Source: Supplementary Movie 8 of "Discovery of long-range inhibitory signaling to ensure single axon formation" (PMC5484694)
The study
The authors use cultured mouse hippocampal neurons, which have one long axon and several shorter minor neurites, to test how signals inside the cell influence the growth of its different processes. Methods include local drug application, live imaging and light-controlled proteins.

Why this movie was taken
It tests activating Rho-kinase by light in the cell body only. A neuron at 3 to 4 days in vitro expresses LOVTRAP-Rho-kinase: the Rho-kinase catalytic domain fused to mCherry and Zdk1, plus a mitochondrial anchor (NTOM20-LOV2). The anchor holds the kinase at mitochondria in the dark and releases it under blue light. Red should be the mCherry-tagged kinase; grey appears to be a transmitted-light image. The white square marks the 20 µm region over the cell body lit at 488 nm. Single panel, confocal. The legend gives irradiation and frames every 5 s; no clock is printed and total duration is uncertain. Companion movies show a control without kinase and a kinase-dead version; identification rests on file number and legend, as no label is printed.

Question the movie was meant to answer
When the cell body is illuminated, do the lengths or shapes of the neuron's processes change, and if so, which ones and when?

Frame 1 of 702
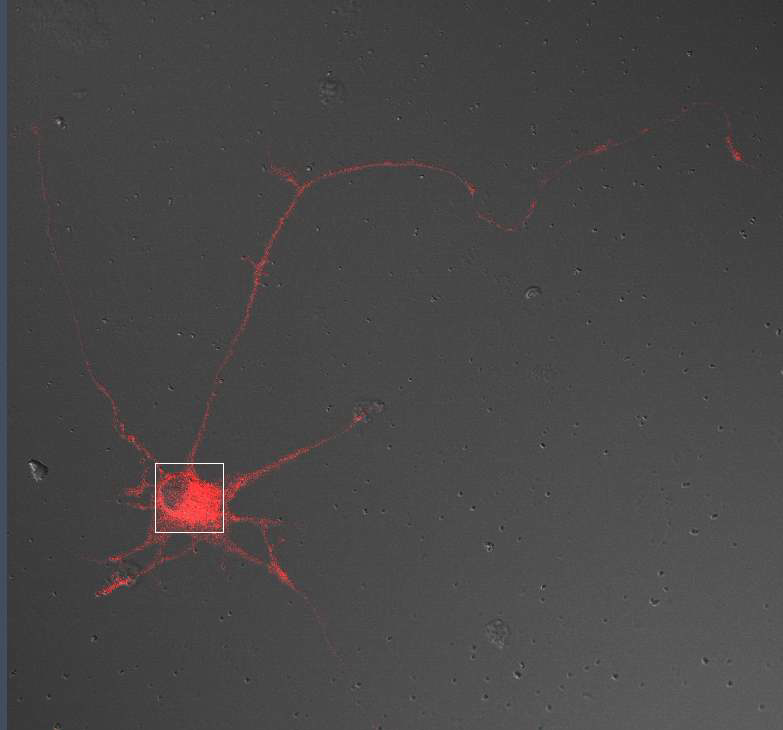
This young hippocampal neuron has already broken symmetry. The longest process, probably the axon, leaves the soma, bears short lateral spikes midway, gives off a short side branch and winds on for roughly 245 µm, judging by the 20 µm square, to a kinase-rich swelling with a thin thread beyond. A second thin process reaches at least 100 µm toward the field edge, so axon identity rests on length alone. The others look like minor neurites. An unbranched one is brightly filled for about 40 µm beyond its broad base, up to some clinging debris, and continues past it as a much fainter thread. A branched one on the lower right has a kinase-rich swelling and a dim distal shaft reaching about 50 µm. Several shorter ones surround the lower soma.

Such processes normally lengthen or retract as microtubule extension and growth-cone actin work against actomyosin contraction. Rho-kinase favours contraction by phosphorylating myosin light chain and inhibiting its phosphatase. In the dark, LOV2 on mitochondria holds the Zdk1-tagged catalytic domain; blue light should free it to diffuse. Lighting only the soma tests whether kinase released there can affect distant processes, and whether short neurites respond differently from the axon.

At this starting point the mCherry-kinase fills the perikaryal cytoplasm, is sparser over the rounded nucleus, and extends faintly along the processes. That fits anchoring to mitochondria, but individual mitochondria are not resolved, so bound and free kinase cannot be separated. All processes are extended, giving the baseline; one frame cannot show whether release has begun.

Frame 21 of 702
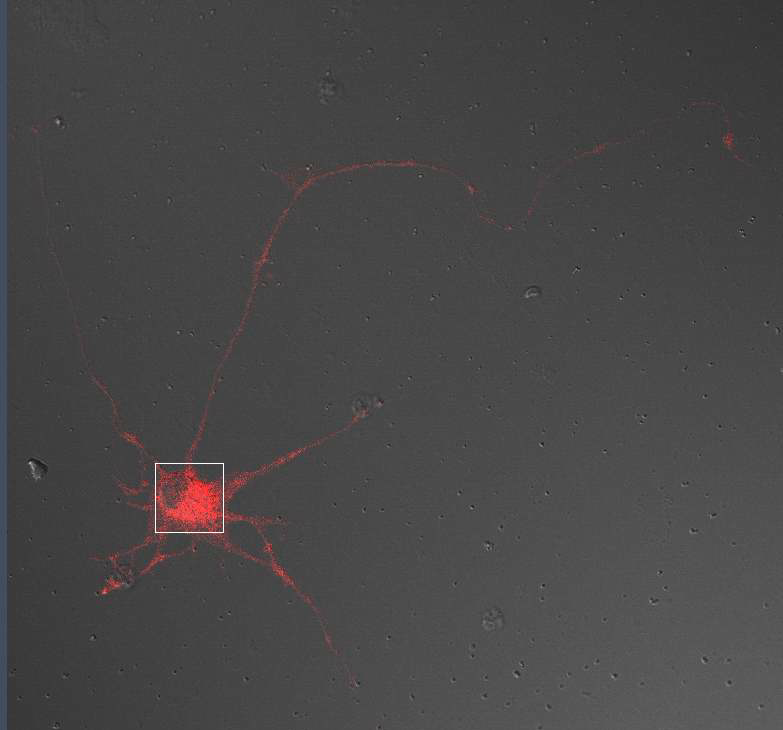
The minor neurites have not collapsed. The lower-right neurite is filling outward: kinase signal now lies about 10 µm farther along it, to a small spot first detectable by around frame 8, while its proximal swelling thins and its distal shaft brightens. The shaft was already there in transmitted light, so cytoplasm, possibly carrying anchored kinase, is moving into an existing process of roughly 55 µm. The tip is not growing.

Elsewhere the tips remodel modestly. The swelling near the axon's end becomes more compact and shifts back about 3–5 µm, while a thin extension still lies ahead of it. The tip of the lower-left neurite moves by no more than 1–2 µm. Young neurites do this spontaneously, so neither change establishes a Rho-kinase effect. Kinase signal fades together in the soma, axon and left process while stationary debris also loses sharpness, so focus is a likelier cause than release or bleaching.

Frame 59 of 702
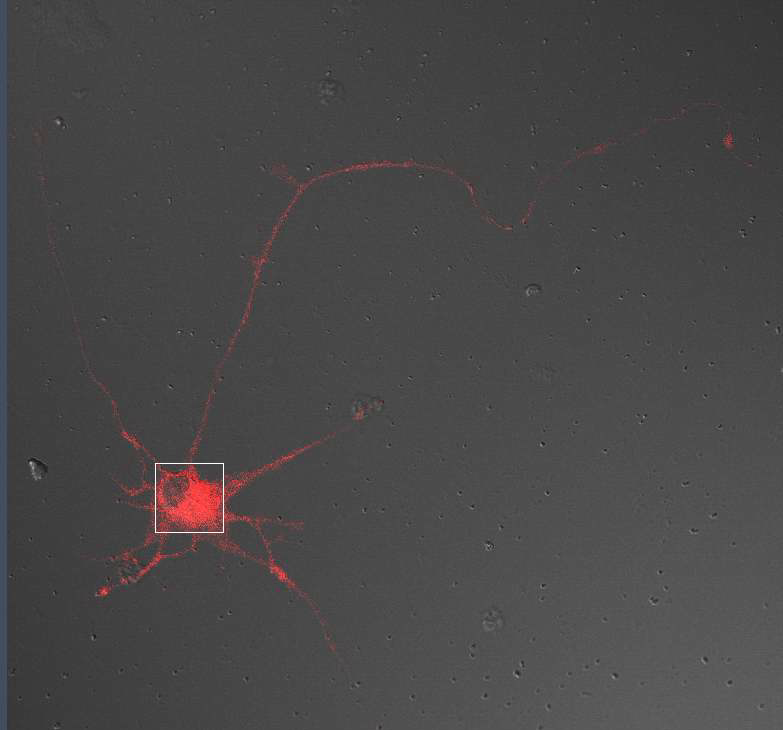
One minor neurite is now pulling back while its neighbours hold or grow. The lower-right neurite's kinase-filled shaft shortens steadily by about 10 µm, undoing the earlier outward spread, as signal gathers again in its proximal swelling. At 5 s per frame that is roughly 3 µm/min. Trace signal remains beyond the shaft, so cytoplasm is probably draining back from a thin process not yet fully withdrawn. Actomyosin contraction driven by released Rho-kinase could do this, but so could an ordinary extension–retraction cycle.

The short side branch just right of the soma instead lengthens by about 5 µm, and the 40 µm unbranched neurite and lower-left tip keep their reach. The axon's distal swelling stays in place. There is therefore no coordinated response of the minor neurites yet.

Kinase signal in the soma and axon dims, then recovers, so the earlier fading was not simply bleaching; focus drift is likely, and it limits any reading of kinase release.

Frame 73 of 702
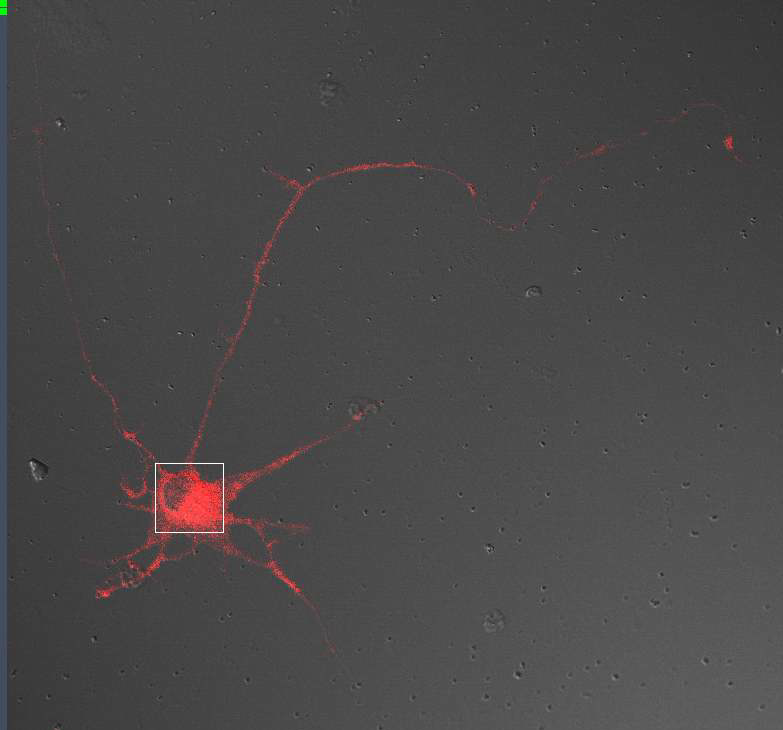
The neuron shows no collective retraction, and this may be the first minute in which kinase is being released. A mark that appears between frames 59 and 61 probably signals irradiation starting, although it is unlabelled. If so, the lower-right neurite's earlier filling and withdrawal were dark-baseline behaviour, which weakens my suggestion that released Rho-kinase drove them.

In that neurite, the compact swelling now spreads into an elongated stretch about 6 µm farther out, while the faint tip hardly moves. Cytoplasm is therefore being redistributed within the shaft, with no net growth. The short branch to the right of the soma and a thin lower-left process each extend by only a few micrometres, and the 40 µm neurite holds its length. The axon persists, and its side branch brightens outward as kinase-containing cytoplasm refills it.

Soma signal continues a recovery that began around frame 40 and shows no step at the mark, so release cannot be read directly. Kinase would still have to diffuse and raise myosin phosphorylation, so about a minute may be too short for visible contraction.

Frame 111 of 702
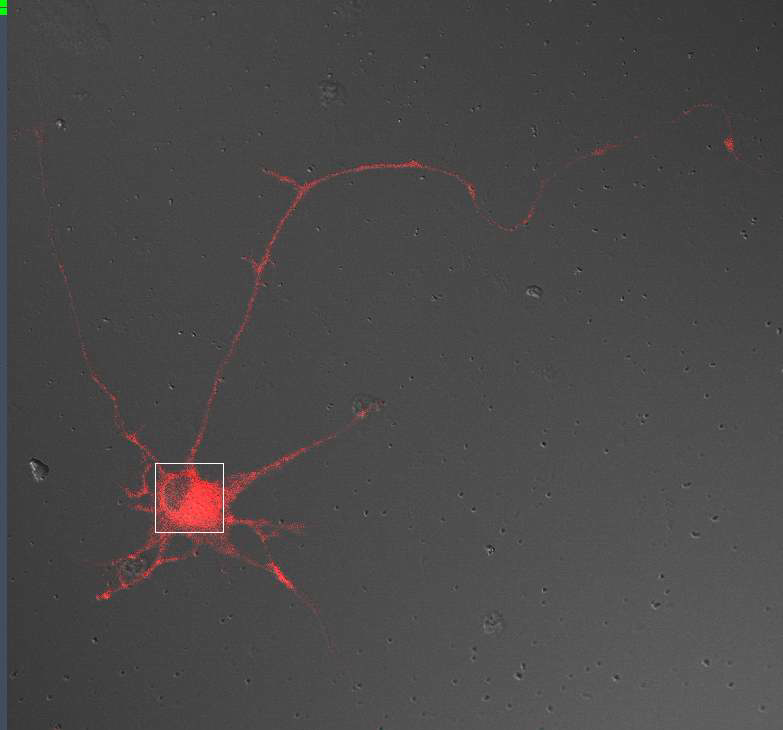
Roughly 4 min after the likely onset of irradiation, at 5 s per frame, the neuron still shows no collective withdrawal of its minor neurites. The 40 µm neurite stays extended: its debris does not move, the kinase-rich bead beside it sits about 2 µm farther out, and a thin thread continues beyond. The debris therefore clings to a point along the neurite and does not mark its tip. The branch right of the soma keeps its reach. In the lower-right neurite, the elongated stretch gathers back into a compact swelling and the distal shaft dims, while trace signal persists to the same tip. This repeats its presumed pre-light behaviour, so it is probably cytoplasm shuttling within the shaft, exaggerated by focus, and need not be Rho-kinase-driven contraction.

The axon remains able to protrude. By about frame 105, the mid-shaft thickening renews its short lateral spikes, about 5 µm long and probably actin-based filopodia. The side branch stays well filled, and faint signal reaches farther beyond the distal swelling. If kinase has been released in the soma, contraction is not yet overriding protrusion there, though release itself remains unmeasured.

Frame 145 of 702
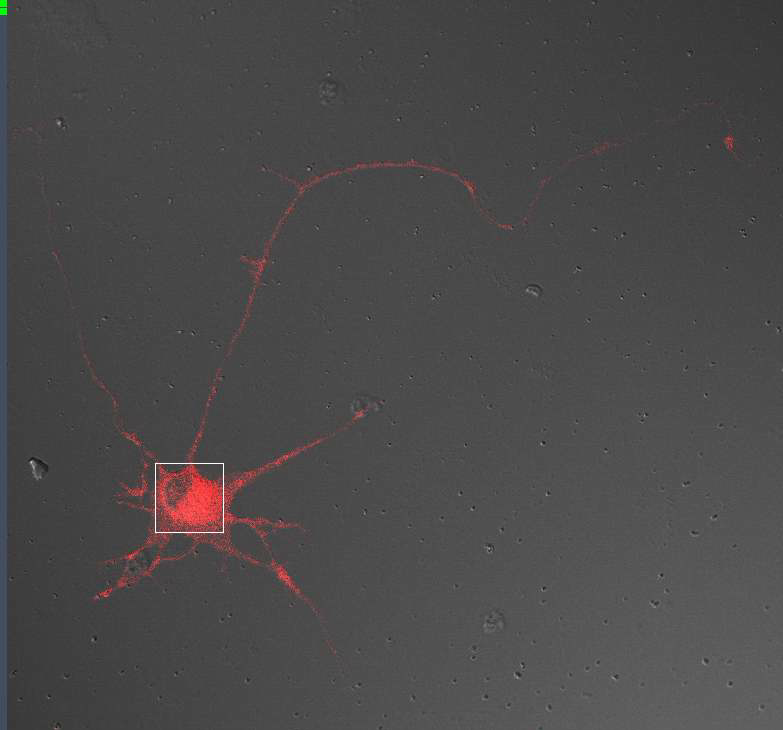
About 7 min after the likely onset of irradiation, the minor neurites still show no shared shortening, so any kinase freed in the soma has not yet tipped them into net retraction. The 40 µm neurite keeps its shaft and its debris stays in place to within about half a micrometre. The lower-right neurite again spreads its compact swelling into a longer stretch, its distal shaft refilling to the same tip, as expected of cytoplasm moving within a lasting process. Short twigs left of the soma advance 2–3 µm, while a lower-left side twig loses a few micrometres, so the response remains mixed.

The axon holds its course and distal swelling. Its side branch empties: the well-filled part shrinks from about 8 to 3 µm, leaving a thin thread to the same tip, so cytoplasm has left without the branch retracting. Kinase signal dims together in the soma, axon and left process, just as it did before the light. That shared timing points to focus and not to bleaching, withdrawal or kinase redistribution.

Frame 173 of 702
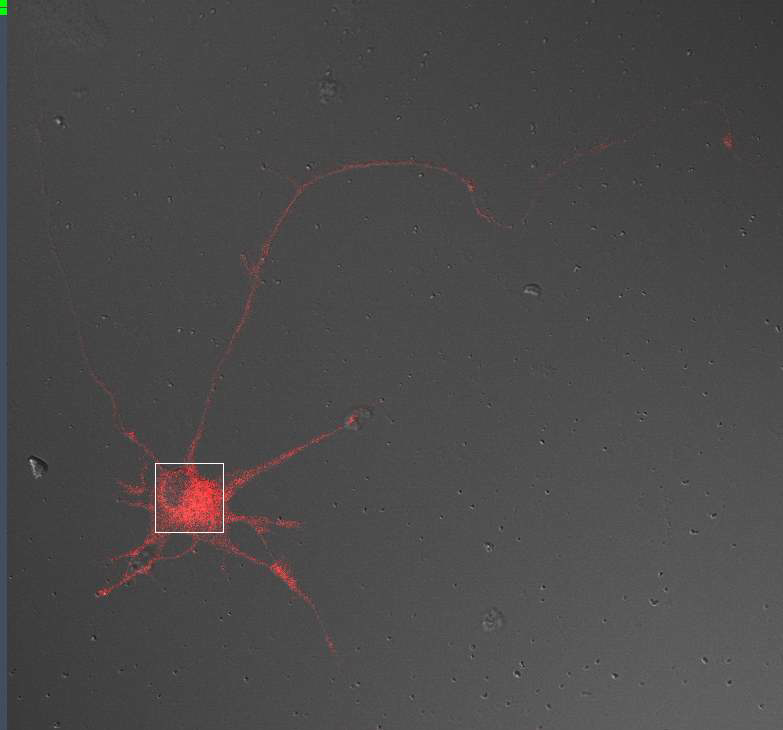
The debris on the 40 µm minor neurite has begun to travel toward the soma, and a kinase-rich bead travels with it. It moves about 3 µm, at roughly 1.3 µm/min with 5 s frames, while other debris stays put, some 9 min after the likely onset of light. The neurite's thin distal thread remains in place beyond it, so the tip is not being drawn in. The debris is probably coupled to material flowing rearward along the neurite, or riding on a shortening thicker part of the shaft. In other cells, particles on actin-rich protrusions ride retrograde actin flow at 1–5 µm/min and stop when myosin II is blocked (PMC2518865). Freed Rho-kinase could therefore drive this motion, but one neurite could also do so spontaneously.

Its neighbours do not follow. The lower-right neurite refills its distal shaft with kinase and keeps its length, and the right-hand and lower-left tips shift by only 1–2 µm.

The axon keeps its course and distal swelling. The spikes on its thickening reorganize, mainly into one oblique spike, so local protrusion continues. Kinase signal fades in the soma, distal axon and left process together, without shortening, consistent with focus.

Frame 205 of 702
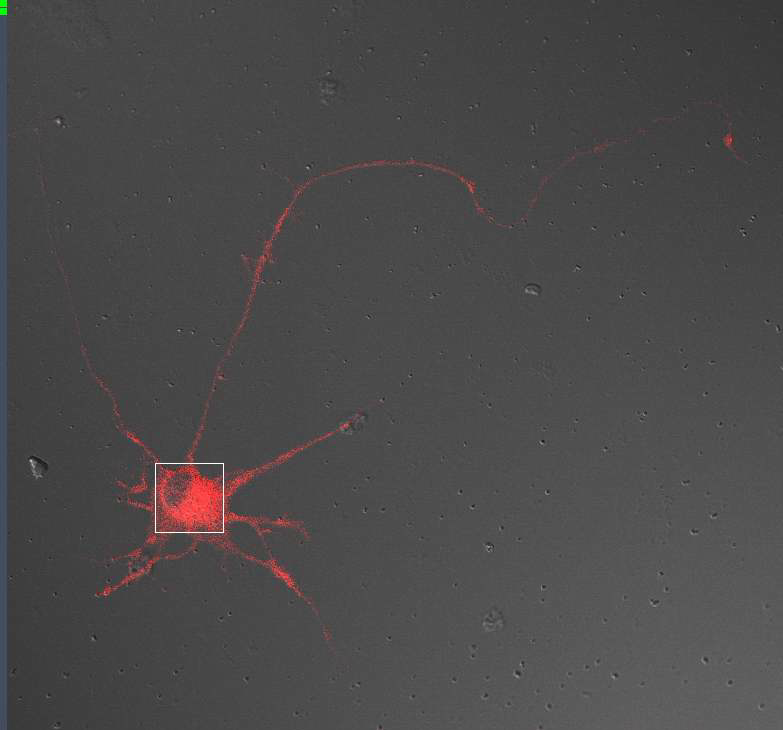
About 12 min after the likely onset of light, the neuron is still remodelling neurite by neurite, without shared withdrawal. The debris and kinase-rich bead on the 40 µm neurite move about 2 µm farther toward the soma, more slowly, while the thin thread still extends beyond them. Material is still moving rearward along a process that keeps its reach, which contraction by released Rho-kinase could assist but does not have to. The lower-right neurite's filled shaft draws in by about 3 µm, within its usual shuttling, while its faint tip holds. Against a general contraction, the branch right of the soma protrudes a few micrometres and its tip bends or forks downward.

The axon's mid-shaft spikes rearrange, and kinase signal strengthens around the thickening and beyond it. An actin-rich wave could do this, but signal returns in the soma, distal axon and left process at the same time, so refocusing is the simpler explanation. It also shows that neither the axon nor the left process had retracted during the dim phase.

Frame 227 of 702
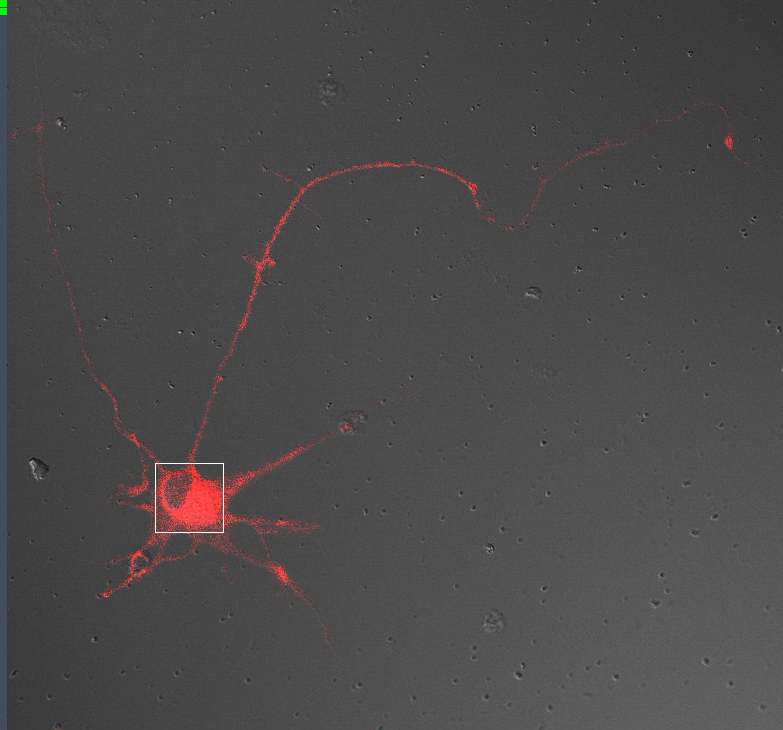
About 14 min after the likely onset of light, the lower-right minor neurite is losing the far end of its filled shaft. Kinase signal in its distal third drops to about a third, the traceable tip moves in by about 6 µm, and in transmitted light the shaft there thins to a thread. Cytoplasm is probably draining toward the soma, as its swelling turns compact again. Contraction by freed Rho-kinase could squeeze it out, but earlier emptying began before the light, and a focus change dims this neurite too.

The debris on the 40 µm neurite has stopped moving. Its shaft dims just short of the debris, where a kinase-rich remnant stays. Since the nuclear outline, axon and left process all sharpen or brighten meanwhile, much of this gap is probably focal. The branch right of the soma loses its fork, straightens and reaches about 3 µm farther, so retraction is not shared.

The axon keeps its length, with spikes now on both sides of its thickening. The left process shows a clearer node giving off a side twig and continues toward the field edge. Kinase release remains unmeasured.

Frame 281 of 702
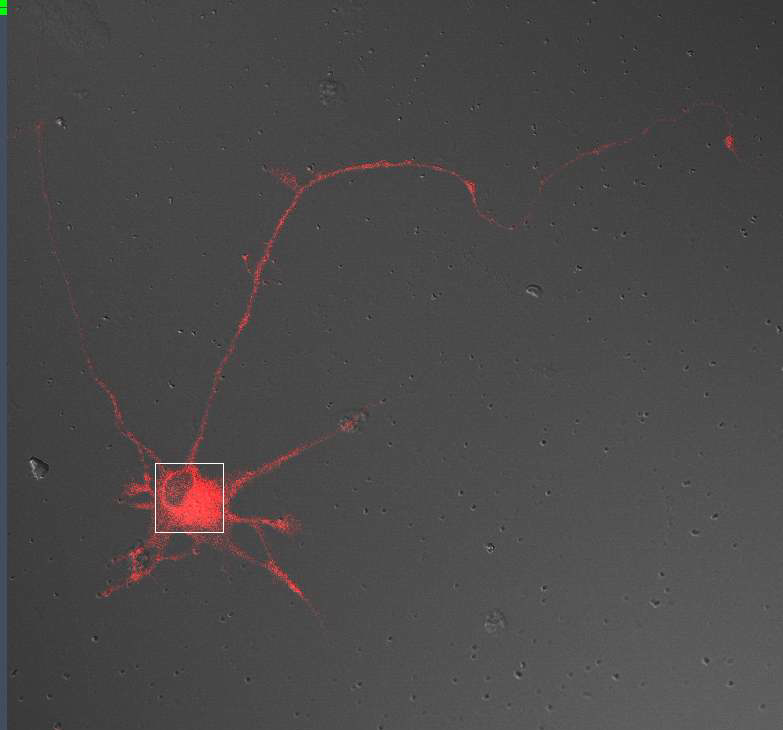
About 18 min after the likely onset of light, the branch right of the soma withdraws by roughly 4–5 µm, more than its recent gain. Most of the loss comes early, then it slows. As the tip draws back, kinase-containing cytoplasm collects in a club-shaped end, which suggests real retraction rather than fading. Contraction by freed Rho-kinase could drive this, but the branch's history of advancing and withdrawing makes a spontaneous reversal equally plausible.

The lower-right neurite spreads its swelling distally again, yet its traceable tip lies another 4 µm closer to the soma, so refilling no longer restores its earlier reach. The 40 µm neurite refills with kinase right up to its debris, which stays put. Its earlier emptying was therefore reversible or partly focal.

The axon keeps its length and remains protrusive. Its spikes reorganize, leaving mainly one, while the side branch fills from a thread into a small fan, probably an actin-rich growth cone. A travelling actin wave could link the two, but axon and left process brighten together, so no movement along the shaft is established.

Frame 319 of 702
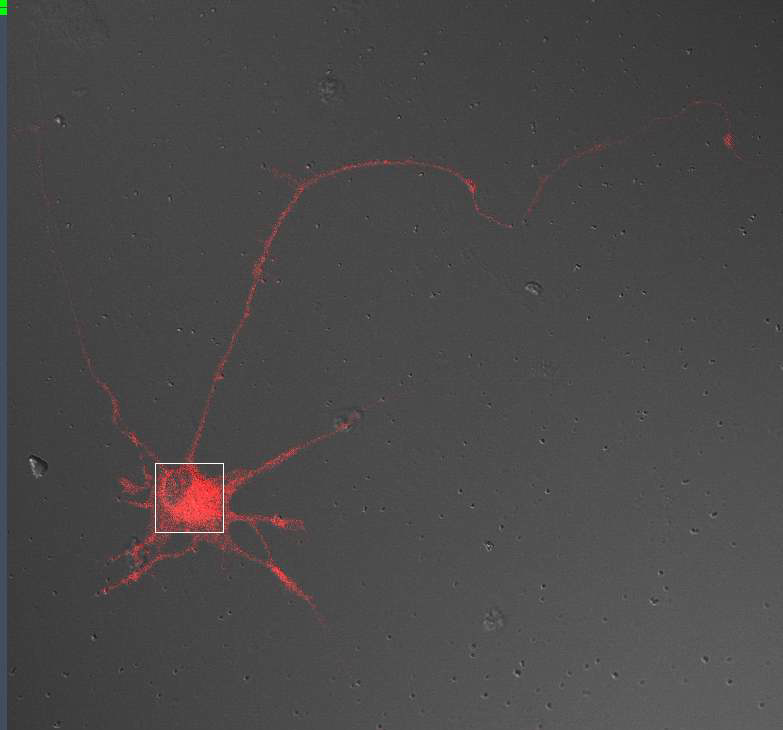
About 21 to 22 min after the likely onset of light, the latest minor-neurite withdrawal has stalled. The branch right of the soma spreads its club-shaped end forward by 2–3 µm around frames 300–306, then draws back to roughly its starting length. This oscillation favours ordinary growth-cone cycling over progressive Rho-kinase-driven contraction. Nearby, the lower-right neurite refills its distal shaft, and a lower-left side twig reaches a few micrometres farther while the main tip there holds.

The 40 µm neurite still carries kinase up to its debris, which moves only about 1–1.5 µm toward the soma, so any tension is weak. Faint signal continues beyond the debris, suggesting that a thin process passes it.

The axon keeps its course. Its side-branch fan collapses, partly reforms, then narrows to a thread, while the signal past the distal swelling becomes traceable several micrometres farther. The nuclear outline blurs again, probably through focus, and gives no reliable readout of release.

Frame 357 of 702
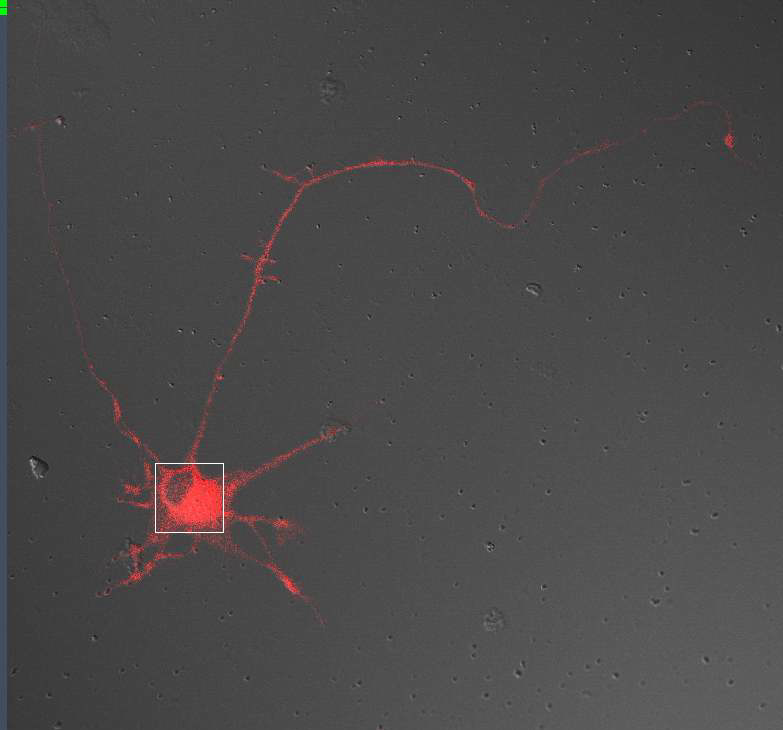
About 25 min after the likely onset of light, the debris on the 40 µm neurite has resumed its inward travel. It moves roughly 5 µm toward the soma, mostly by frame 344, peaking near 2.5–3 µm/min, then slows, while other large debris stays still. It has now covered about 11 µm in bouts separated by pauses. The thin thread beyond still reaches as far as before, so the neurite itself has not shortened: debris and its kinase-rich bead are sliding along it. Rearward actin flow that grips intermittently could do this, with freed Rho-kinase possibly assisting through myosin, but neither is labelled.

Kinase-filled cytoplasm also recedes from the lower-left tip and its side twig by several micrometres, though faint material remains there. The right-hand branch keeps its reach and broadens its tip, and the lower-right neurite holds its filled shaft, so changes are still selective.

The axon shows no retraction. Spikes regrow on both sides of its thickening, and another rises beside the branch point, so local actin protrusion probably still outweighs contraction there.

